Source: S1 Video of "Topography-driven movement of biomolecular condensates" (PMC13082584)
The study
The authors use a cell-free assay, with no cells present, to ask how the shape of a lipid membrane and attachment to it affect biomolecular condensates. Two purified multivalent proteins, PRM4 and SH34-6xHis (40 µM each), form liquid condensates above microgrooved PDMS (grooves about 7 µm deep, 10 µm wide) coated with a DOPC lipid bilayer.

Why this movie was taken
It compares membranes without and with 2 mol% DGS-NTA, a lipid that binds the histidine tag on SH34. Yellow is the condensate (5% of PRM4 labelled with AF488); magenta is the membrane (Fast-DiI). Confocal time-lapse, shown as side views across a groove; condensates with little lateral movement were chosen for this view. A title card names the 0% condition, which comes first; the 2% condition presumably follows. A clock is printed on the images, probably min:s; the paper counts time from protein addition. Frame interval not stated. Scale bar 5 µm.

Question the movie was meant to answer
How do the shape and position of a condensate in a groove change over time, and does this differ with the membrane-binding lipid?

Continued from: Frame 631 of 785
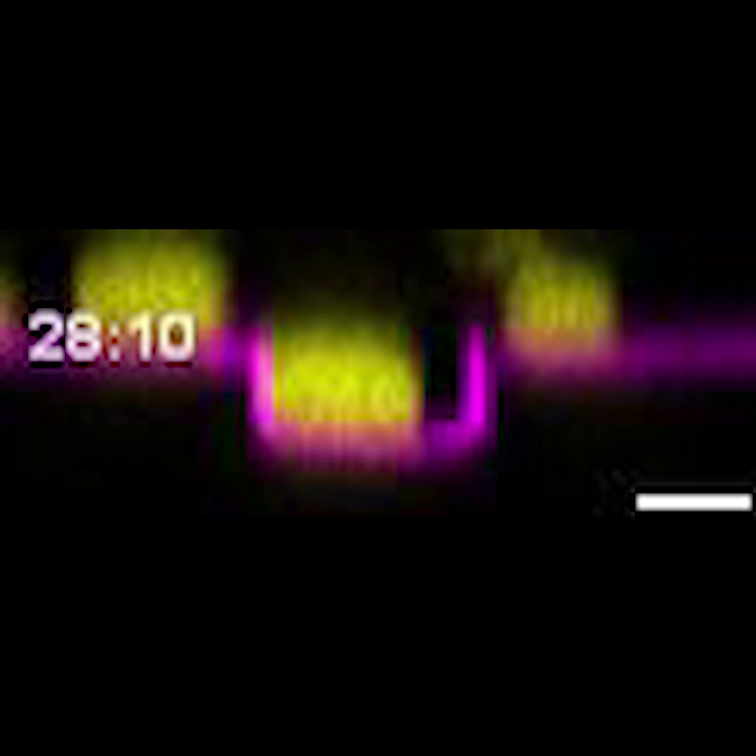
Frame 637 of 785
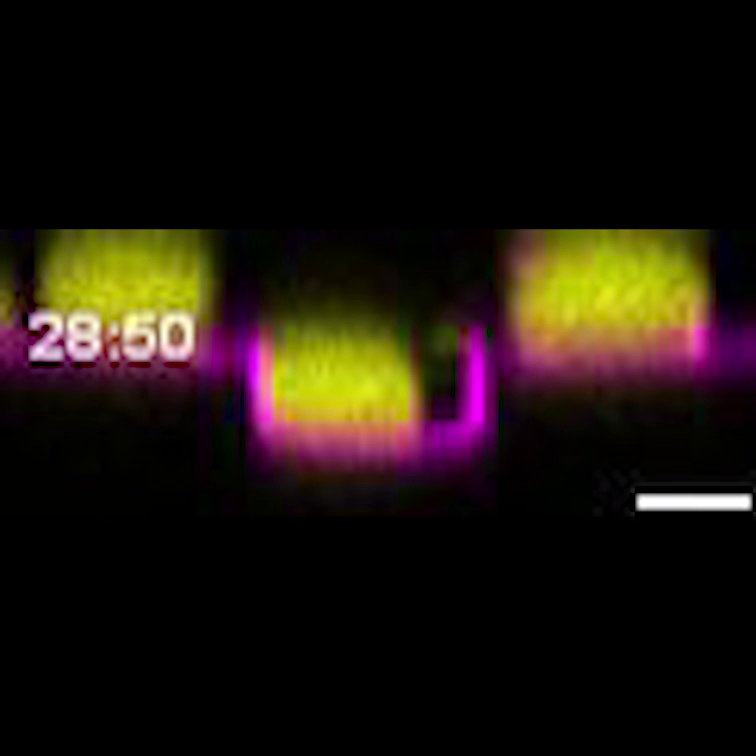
With the tether, the condensate on the far ridge grows sharply, most likely by fusing with a larger droplet. Between 28:10 and 28:50 its PRM4-rich body brightens and widens from nearly 5 to almost 9 µm. The separate signal above the rim disappears, which supports my guess of an arriving droplet, though more material may have come from outside this plane.

Its groove-side edge barely moves while the far edge advances about 4 µm. SH34 bound to DGS-NTA may help hold that edge, so the new volume spreads over the ridge without visibly spilling into the groove.

Inside the groove, a faint PRM4 patch now appears high in the bare gap, near the far wall. It could be a small droplet entering or the edge of condensate just outside this plane. The main groove condensate keeps its corner and its width, so its two-walled test is still to come.

Fast-DiI also brightens at the far edge of the ridge condensate. Membrane may be gathering there, but movement during the scan could mimic this. The condensate on the other ridge widens by about 1 µm.

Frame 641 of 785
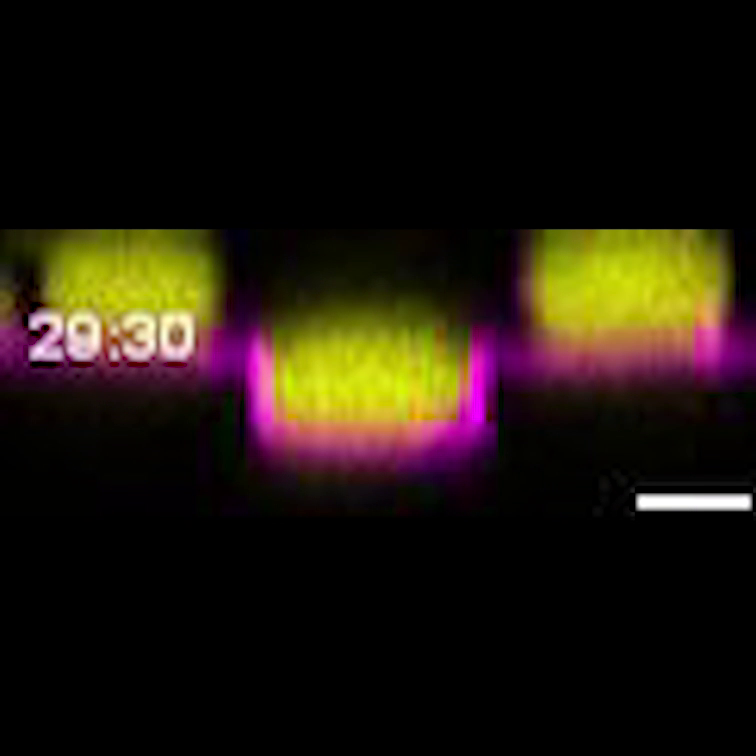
With the tether, the condensate in the groove has now bridged to the far wall, so the two-walled test can begin. After minutes of slow advance, its front crosses the last 2 µm or so within 40 seconds, taking the PRM4-rich body to just over 8 µm wide. Its top does not sink, so it probably gained volume. The faint patch seen high in the gap at 28:50 may have been the incoming droplet, or the leading edge of condensate along the groove, with which it fused. Binding of SH34 to DGS-NTA on the far wall could then have pulled the front across. The join itself falls between time points, and the far bottom corner is not yet filled.

At about this width the untethered droplet jumped out; this one is still seated, though only for one time point.

The far-ridge condensate slides about 1 µm away from the groove at nearly constant width, so its groove-side edge was less firmly held than I suggested. The brighter Fast-DiI at its outer edge moves with it, favouring membrane gathered there over a fixed feature.

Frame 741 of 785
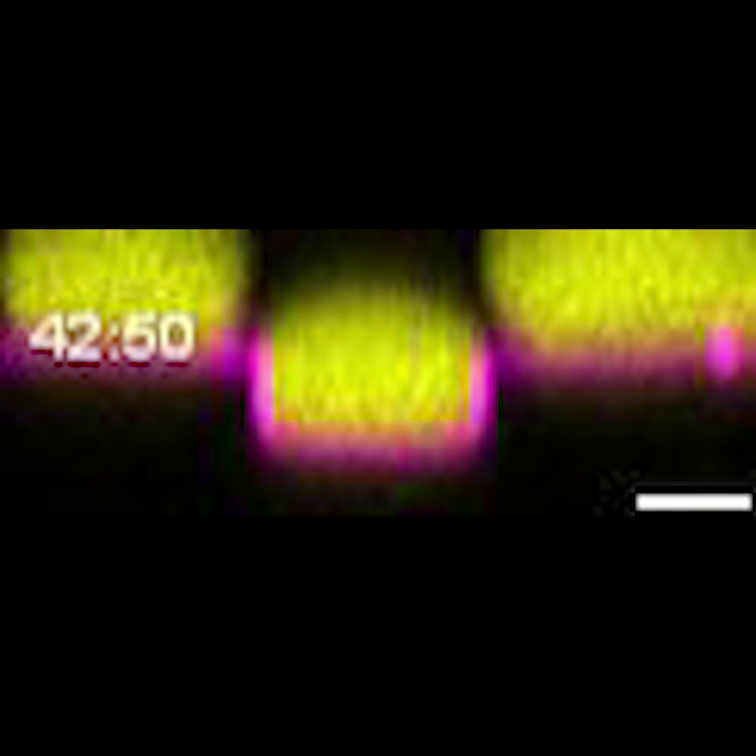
With the tether, the condensate passes the test the untethered one failed: it spans the groove wall to wall and stays down for more than 13 minutes. By 30:10 the PRM4-rich body has filled the far bottom corner, completing its contact with floor and both walls. SH34 bound to DGS-NTA there probably makes this contact favourable enough to outweigh the curved, squeezed shape.

With no floor left to cover, new material goes upward. At 30:50 a separate PRM4 body about 4 µm wide hovers above the groove condensate and is gone by 31:30, and at 33:30 a bright cap sits on its top; both may be droplets merging from above. By 42:50 a smooth dome stands about 1 µm higher and bulges above the rims without lifting the base.

The ridge condensates also enlarge, one abruptly by 30:10 and the far one between 42:10 and 42:50, likely by fusion. They approach the rims but stay separate from the groove condensate. The bright Fast-DiI at the far one stays in place as the condensate's edge grows outward past it, and fades by about 37:30. A compact spot beneath the condensate appears at 42:50, possibly lipid debris or membrane caught where two condensates met.

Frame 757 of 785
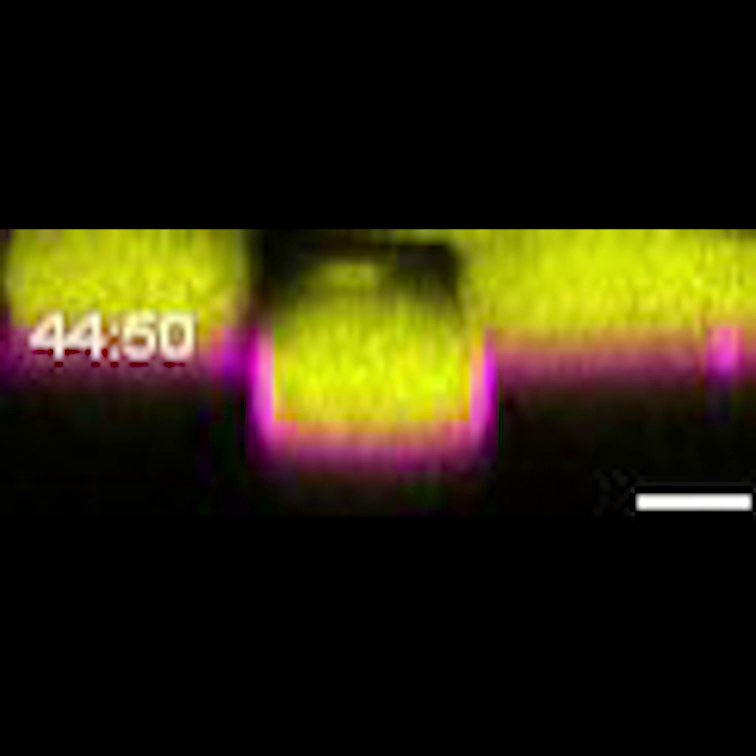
With the tether, the condensate on the far ridge spreads to the groove rim and then over it, while the groove condensate keeps its hold on floor, walls and both corners. By 43:30 PRM4 signal has filled in the undercut beside the rim, and by 44:50 the ridge condensate overhangs the opening by about 1 µm. SH34 binding to DGS-NTA probably favours covering the last bare ridge membrane, with added volume then pushing the edge past the corner.

At 44:50 a small PRM4 patch also appears above the groove dome, and faint signal in the topmost slices reaches out from the ridge condensate. These abrupt layers could be a fusion beginning partway through the scan, or a droplet arriving from above. The gap at the rim has nearly closed, but blur hides whether the liquids have joined.

The coming merger, if it is one, would test the tether harder: fusion pulled the untethered droplet off its site. The compact Fast-DiI spot stays put.

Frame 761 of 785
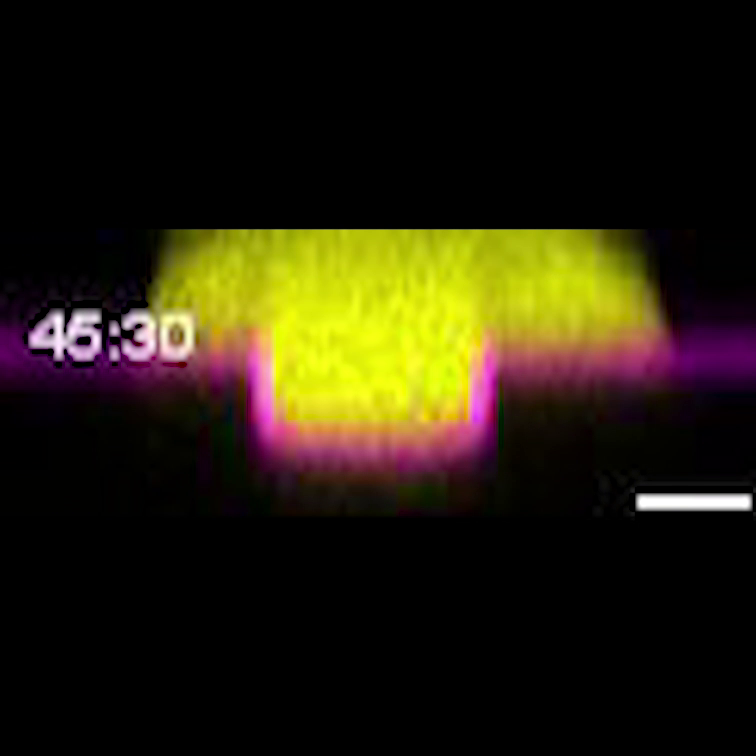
With the tether, the condensate in the groove fuses with its neighbours on both ridges and still keeps its seat. Within 40 seconds, a single PRM4-rich body about 22 µm wide spans the opening, while the part below the rims continues to fill both bottom corners. The gap above the dome has vanished, supporting the idea that fusion was beginning at 44:50.

Surface tension probably drew the joined liquid toward a more compact shape centred on the groove: its outer edges retreat about 6 µm on one ridge and at least 4 µm on the other, baring membrane there. SH34 bound to DGS-NTA therefore doesn't pin the edge, but floor and walls together seem to anchor the body. The untethered droplet was drawn onto a ridge by fusion, but there with a single neighbour on one side; partners on both sides pull more evenly, so this is not a like-for-like test of the tether.

The new sides slope outward toward the ridge, unlike the undercut untethered droplet, which fits stronger wetting. The compact Fast-DiI spot is gone, perhaps swept away by the retreating edge.

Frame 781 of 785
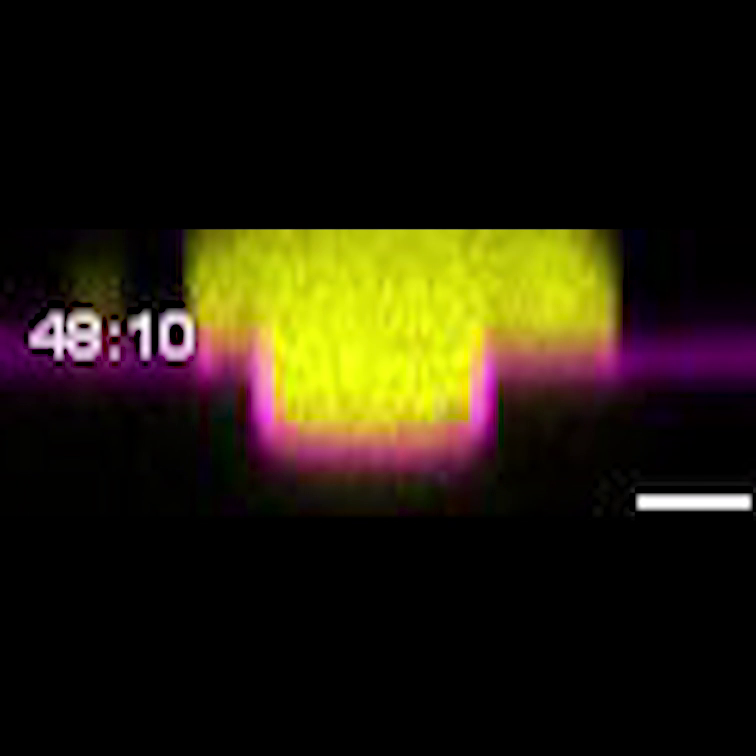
With the tether, the fused condensate finishes relaxing around the groove and stays anchored in it. Its PRM4-rich body narrows from about 22 to 19 µm as each ridge edge retreats by roughly 1.5 µm, mostly by 46:50, then nearly stops. This decelerating approach to a compact shape fits surface tension in a viscous liquid. The displaced volume probably goes upward or along the groove, but the top lies beyond the imaged volume.

The untethered merger settled within about 40 seconds; this one takes roughly two minutes. SH34 bound to DGS-NTA could add drag, but geometry may explain it as well. In the study's view from above at 4% DGS-NTA, condensates are long strips, fusion travels along the groove as a front, and the ridge edges draw in over about two minutes as it passes. A front passing through this plane would look similar.

The outward slope I read as stronger wetting was partly transient: the sides are now nearly upright, although still not undercut. Throughout, the base fills both bottom corners.

On one newly bared ridge, a small droplet appears at 46:10 and has nearly vanished by 48:10, never joining the main body in this plane. It probably drifted through.

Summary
PRM4 and SH34 bind through many weak bonds and separate into a liquid that fuses and rounds up. Whether it stays in a groove appears to depend on how favourable membrane contact is compared with deforming the droplet.

Without DGS-NTA, a compact condensate sat on the floor at 07:45, about 6 µm wide, and grew to about 8 µm, spanning the groove by 19:05. At 19:45 it was caught jumping, and by 20:25 it had cleared the floor. Perched at the opening, it grew in steps, probably by fusion, to about 18.5 µm at 29:45. Another fusion drew it onto a ridge between 31:45 and 32:25.

With 2% DGS-NTA, a condensate wedged into a corner at 07:30, spread along the floor, partly in steps, and reached the far wall at 29:30. It then filled both corners and domed upward. At 45:30 it had fused with both ridge neighbours, and by 48:10 it had relaxed into a compact body still filling the groove. SH34's histidine tags binding DGS-NTA probably provide this hold.

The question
The movie answers clearly for these two condensates, but only partly in general. Without the tether, the condensate stayed rounded, left the groove once it spanned it (frames 217 and 247), perched above it (291), then was drawn onto a ridge (307–311). With the tether, it followed wall and floor (477), bridged the groove at a similar width without rising (641), and kept its base through growth and fusion (741–781).

This fits stronger wetting through DGS-NTA. However, each condition shows one selected condensate, growth histories differ, and blur hides contact angles. The fusions also differ: the untethered droplet merged with one ridge neighbour, the tethered one with neighbours on both sides. Binding itself is inferred. Imidazole competition or an SH34 lacking the tag would test it.

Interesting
1. The untethered condensate escaped within 40 seconds of spanning the groove, not gradually. This could mean an instability set by droplet size relative to groove width. Moderately sure; a merger could have triggered it. Test: vary groove width and image faster.

2. Tethering anchored the groove base but not the ridge edges, which retreated by several micrometres after fusion. The study's 4% DGS-NTA movie, seen from above, shows the same retreat as fusion travels along a groove. Relaxation took about two minutes, against under 40 seconds without the tether. Mobile tethers are predicted to add drag (PMC13256346), but a travelling front in strip-shaped condensates could also stretch the time. The retreat is clear; drag is uncertain. Test: compare size-matched fusions, imaged in three dimensions, across DGS-NTA levels and lipid mobilities.

3. Fast-DiI brightened at a tethered ridge condensate's outer edge at 28:50, shifted with it once, then stayed behind as the edge advanced and faded by about 37:30. A compact spot appeared beneath the condensate at 42:50 and vanished after fusion. Membrane could be gathering or bending there. Low confidence: lipid debris, which the 4% movie shows being overrun by condensate, scan motion, dye partitioning or bleed-through could contribute. Test: use a second lipid dye, single-label controls and fast three-dimensional imaging.

